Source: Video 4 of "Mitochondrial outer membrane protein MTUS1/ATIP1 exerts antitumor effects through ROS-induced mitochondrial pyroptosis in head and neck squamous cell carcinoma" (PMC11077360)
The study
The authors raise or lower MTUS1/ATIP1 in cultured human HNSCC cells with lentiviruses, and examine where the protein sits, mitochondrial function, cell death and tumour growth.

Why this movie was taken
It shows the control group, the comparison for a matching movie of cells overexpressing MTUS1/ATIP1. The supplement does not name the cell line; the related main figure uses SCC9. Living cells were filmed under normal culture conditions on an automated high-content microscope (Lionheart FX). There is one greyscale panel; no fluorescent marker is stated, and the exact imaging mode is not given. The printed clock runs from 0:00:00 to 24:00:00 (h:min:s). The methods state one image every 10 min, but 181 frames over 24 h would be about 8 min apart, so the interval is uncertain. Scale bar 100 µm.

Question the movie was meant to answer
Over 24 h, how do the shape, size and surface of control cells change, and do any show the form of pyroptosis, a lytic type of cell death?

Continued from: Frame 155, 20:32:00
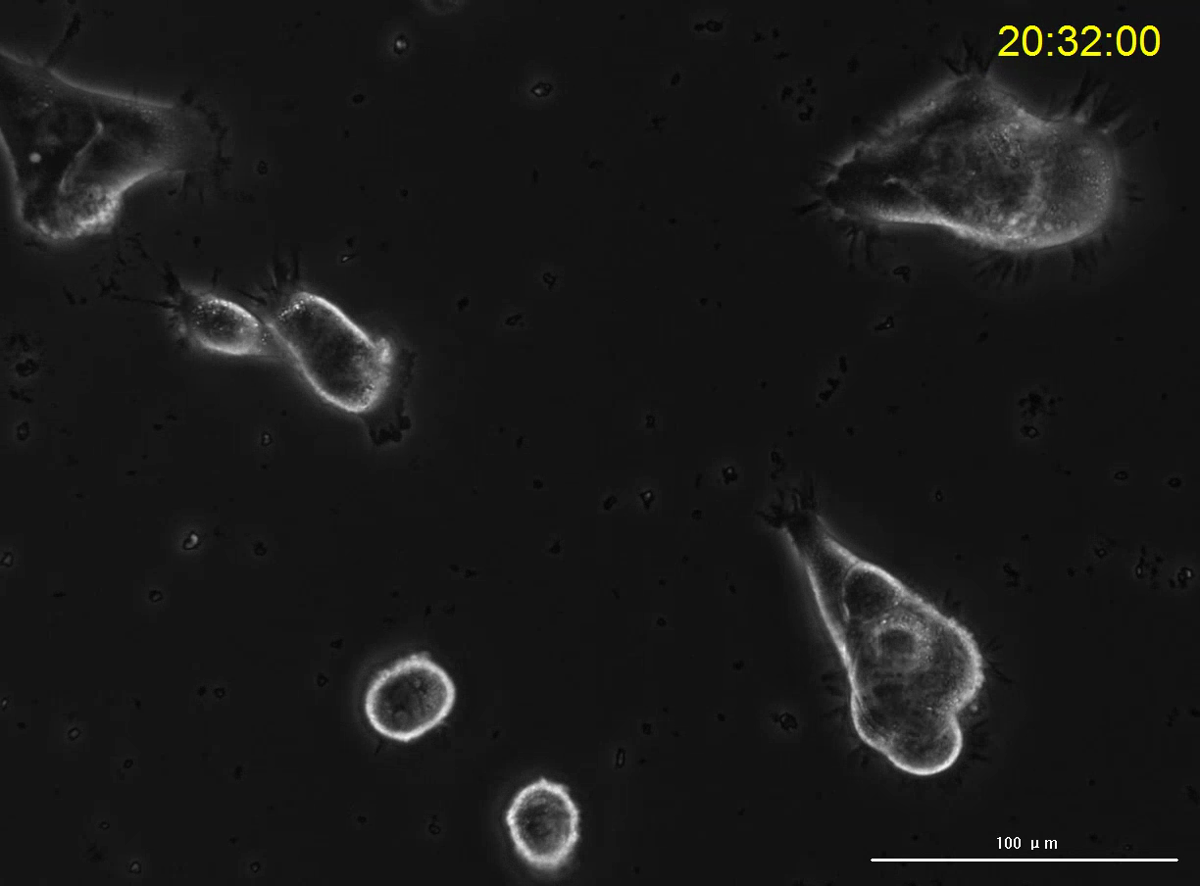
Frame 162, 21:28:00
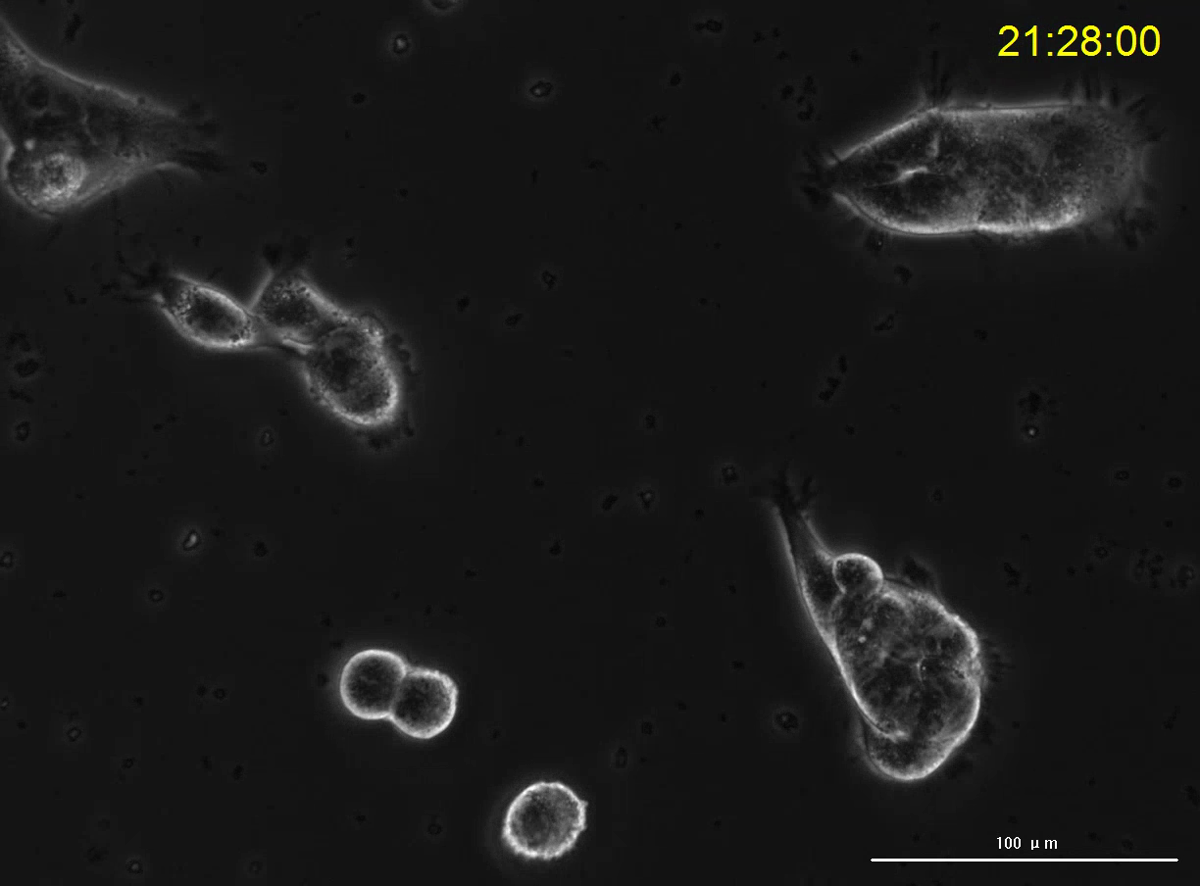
The control groups are rearranging at their junctions, and the first daughters' sphere comes apart into two cells. An internal boundary and slight waist are visible by 21:04, and the waist deepens to leave two linked spheres of about 22 µm by 21:28. Each partner is now about as large as their shared parent was, so both have grown through most of a cell cycle while staying round and unspread. Rising cortical tension, perhaps mitotic rounding, is probably loosening the compacted doublet; a new division after earlier re-fusion is not excluded.

Beside the cluster's stalk, a dark-centred cell rounds up by 20:48 into a smooth sphere of about 21 µm on a narrow base, held to 21:04. At 21:12 it is a shallow cap over a second round profile, at 21:20 a sphere of only about 13 µm, then about 16 µm. Rounding followed by an abrupt drop in size would fit a division with one daughter hidden in the mass, but no furrow is seen, and a cell squeezed between neighbours or a large bleb is possible. Its shrinkage argues against a lytic balloon.

The trio's capsule regains a waist and boundary, so it was at least two cells. The sheet narrows into a taut bullet shape, probably through actomyosin tension between anchored ends. The edge pair's granular partner rounds but stays intact. No cell ruptures.

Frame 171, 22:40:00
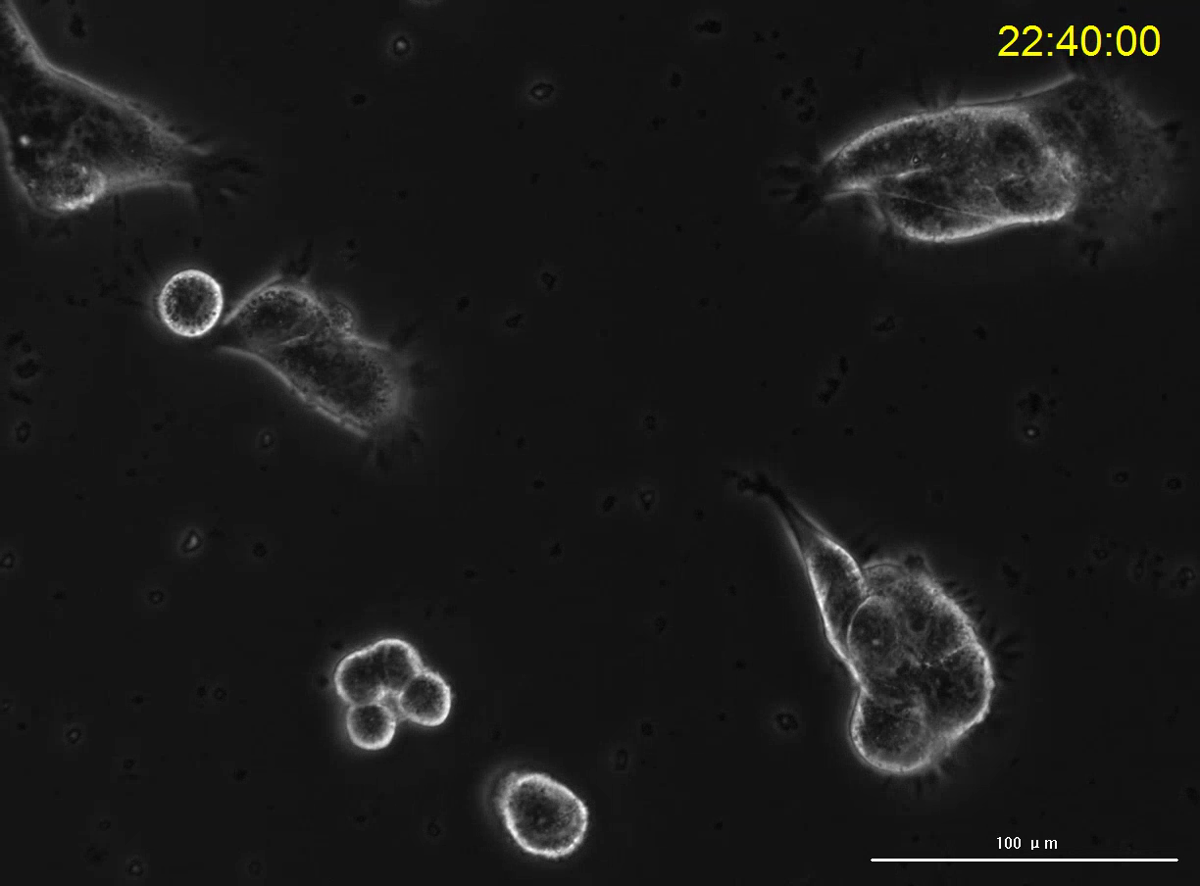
The first daughters complete a second round of division, so they were alive and cycling throughout their long rounded phase. One ~22 µm sphere is intact at 21:36, furrowing at 21:44 and two smaller cells by 21:52; its sister is intact at 22:24 and divided by 22:40, leaving four linked cells of about 15–17 µm. Mitotic rounding therefore probably drew the pair apart. Each partner divided on its own, about 50 min apart, which argues that they had stayed separate cells rather than re-fusing. With their own birth between 0:56 and 1:04, they give a cycle of about 21 h.

The trio's end cell releases its tip and is a 20 µm sphere by 22:08. It recovered from such rounding before, so mitosis is unproven. Its two neighbours flatten and spread, and the sheet extends a low lamella, probably through integrin grip. The cluster absorbs its small lobe by 21:52, arguing against lytic ballooning, while its stalk cell becomes distinct. The lowest body turns oval, and no cell ruptures.

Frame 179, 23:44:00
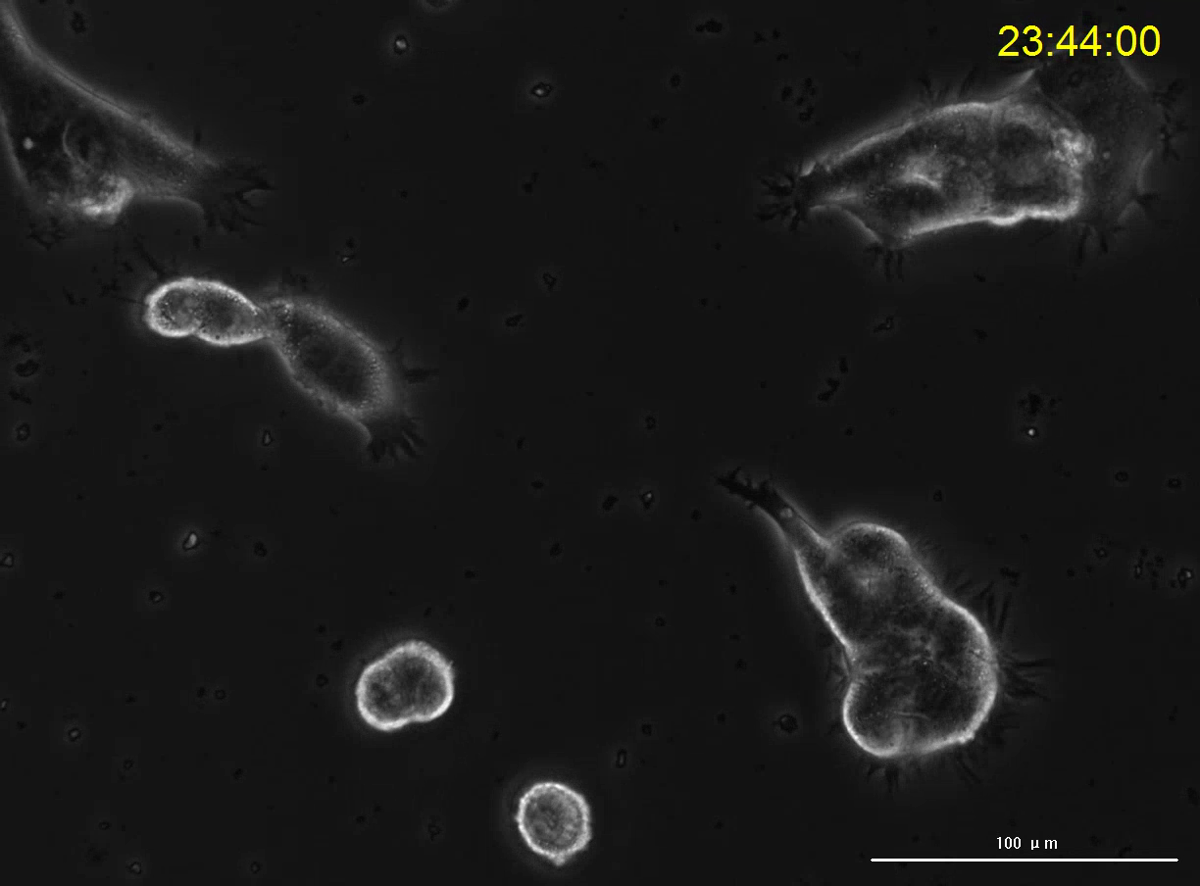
The trio's rounded end cell was in mitosis, which settles the last note's doubt: the ~20 µm sphere is intact at 22:48 and is two linked daughters of roughly 13–16 µm by 22:56. By 23:20 they overlap as one oval. By 23:44 they and the nearest neighbour, which seems to lift its flattened margin, form a notched capsule about 38 µm long; the other neighbour stays flat with a spiked corner. Contact and cortical tension probably compact the new daughters while integrins hold the flat cell. The small ring-bearing body, distinct again until 23:04, fades without ballooning.

The four newest daughters still show lobes and a boundary at 23:04–23:12, then compact by 23:44 into a notched bean about 33 µm long, again hiding their number. The lowest body returns from about 28 to 24–26 µm, against progressive swelling. The cluster smooths into lobes as its stalk cell blends in, while the sheet and edge pair keep spiked corners, probably adhesive anchors. No cell ruptures: the controls are still proliferating and show no pyroptotic form.

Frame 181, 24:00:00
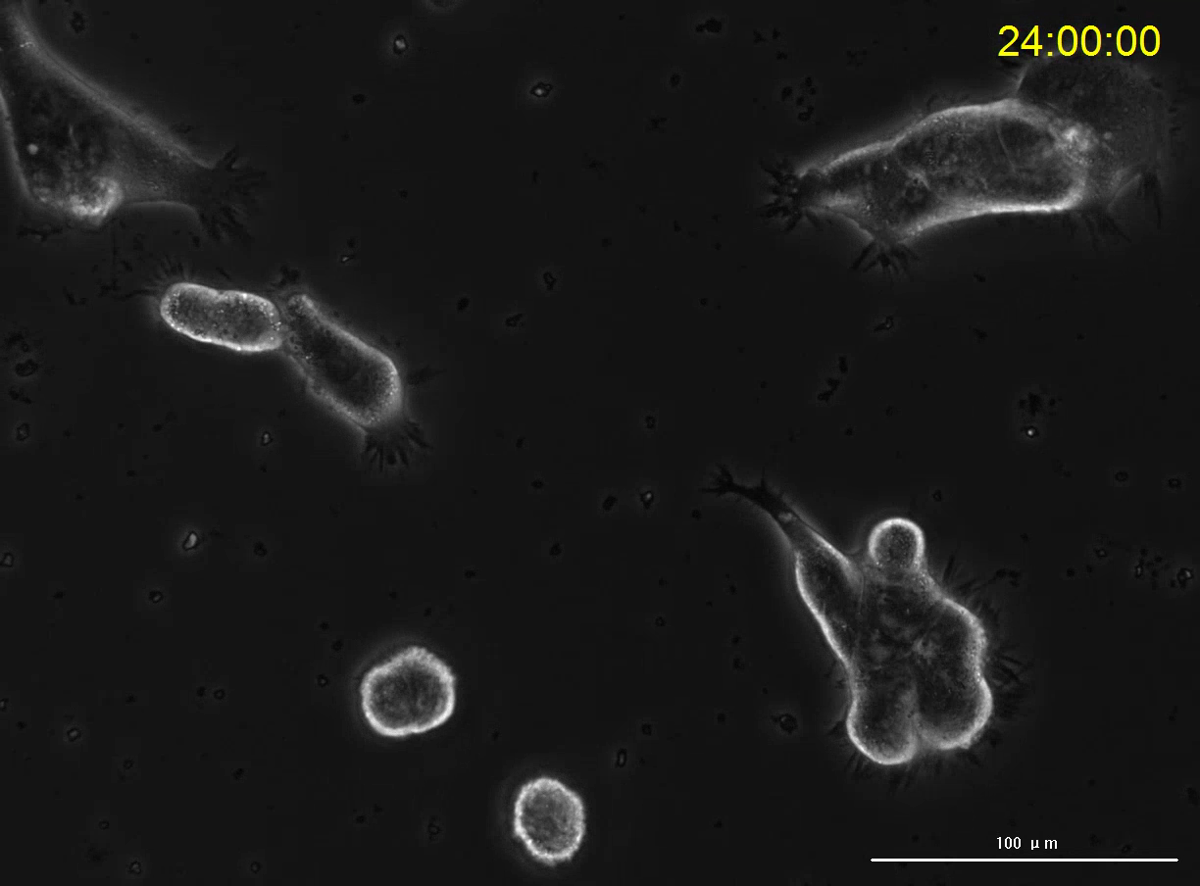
The control cells end the movie still remodelling their contacts. In the cluster, a broad dome beside the stalk narrows by 23:52 and becomes a smooth sphere about 18 µm across on a constricted base by 24:00. Cortical tension is probably rounding a cell out of its neighbours; mitotic entry or a large bleb is also possible, and the movie ends too early to decide. Its base narrows as it rounds, without progressive swelling. At the opposite pole, a deepening cleft separates two lobes, probably through junction loosening.

The trio's flat neighbour narrows and its rim brightens, as if lifting while its spiked corner still grips. The sheet's lower margin smooths into a taut curve between anchors. The four daughters lose their notch and compact further, while the lowest body stays intact.

Over 24 h, these controls divided, aggregated and partly spread; knobs and lobes repeatedly resolved, and no tracked cell showed pyroptotic ballooning and rupture. One small field without a death marker cannot exclude rare or non-lytic death.

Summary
These carcinoma cells balance three forces: cortical actomyosin tension rounds them, contacts (probably cadherin-based) join them, and grip on the substrate (probably through integrins) flattens them. At 0:00 nearly all were round and unspread. Until about 8 h, neighbour contact mostly outweighed spreading: pairs compacted, loosened and rotated. From about 9 h, groups began to flatten, at first only briefly. By 13:52–15:20 the oval of three cells and its neighbours had merged into an attached sheet with an anchored arm. The trio became tapered and spiked, and the large cluster grew an anchored stalk by 19:12. Grip stayed reversible, with edges recoiling and re-extending to the end.

Cells divided throughout, with about eleven likely divisions: near 1:00, 6:00, 7:24, 8:44, 14:28, 15:32, 15:56, 18:12, 21:44, 22:32 and 22:52. Two more, in the lowest body around 15:28 and beside the cluster's stalk around 21:08, are uncertain. Dividing members of groups rounded up, split and usually settled back within minutes. Two isolated round bodies hardly moved and never spread.

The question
The control cells went from round singles and small aggregates (0:00) to spread, spiked colonies (15:20, 20:32, 24:00), while two bodies stayed round. Fast size changes followed division, compaction, flattening or rounding. The two round bodies also enlarged slowly, from about 23–24 µm across at 8 h to about 28 µm by 20–22 h, and the one that then divided shows this can be cell growth rather than swelling. Surface knobs and blebs came and went. Lobes that could have been mistaken for pyroptotic balloons moved, shrank, divided or merged back, such as the spindle-shaped group's end cell at 7:28 and the cluster's ring-bearing body at 8:16. No tracked cell ballooned and ruptured.

In the matching overexpression movie, cells lose their bright rim, push out a smooth dim balloon (for example 3:20–3:52) and remain as dim granular ghosts that accumulate. Here only the lone granular body at 0:00, probably already dead, looks like such a ghost at full cell size. The movie answers the shape question clearly but the death question only partly: the field is small, has no death marker and cuts off the edge group. The overexpression field also starts much more crowded, so one pair of fields does not prove that MTUS1/ATIP1 caused the difference.

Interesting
First, daughters pressed into one smooth sphere with no visible boundary, and one such pair later divided cell by cell. This is probably strong adhesion-driven compaction. Re-fusion after incomplete cytokinesis is unlikely for this pair, since a boundary returned before either divided and they divided about 50 min apart. Membrane and nuclear labels, with E-cadherin blocking, would decide.

Second, that pair grew and cycled without spreading: born by 1:04, its members divided around 21:44 and 22:32, a cycle of about 21 h. Proliferation may need little spreading, a trait linked to tumour growth. The divisions are clear, but this is one lineage, and its fixed position suggests some attachment. Non-adhesive culture with cell-cycle reporters and integrin or FAK inhibition would test it.

Third, round profiles appeared inside the cluster (11:44, 20:32) and the lowest body (15:20), and a granular body, probably a dead fragment, moved from the sheet's corner about 40 µm inward between 13:28 and 16:24. The profiles are likelier overlapping cells than cell-in-cell structures, since the lowest body's profile vanished as it became a waisted capsule. The granular body was either carried over the cells or engulfed by them. Confocal stacks of mixed, differently labelled cells, with a ROCK inhibitor to block entosis and a pH-sensitive dye on dead cells, would separate these.

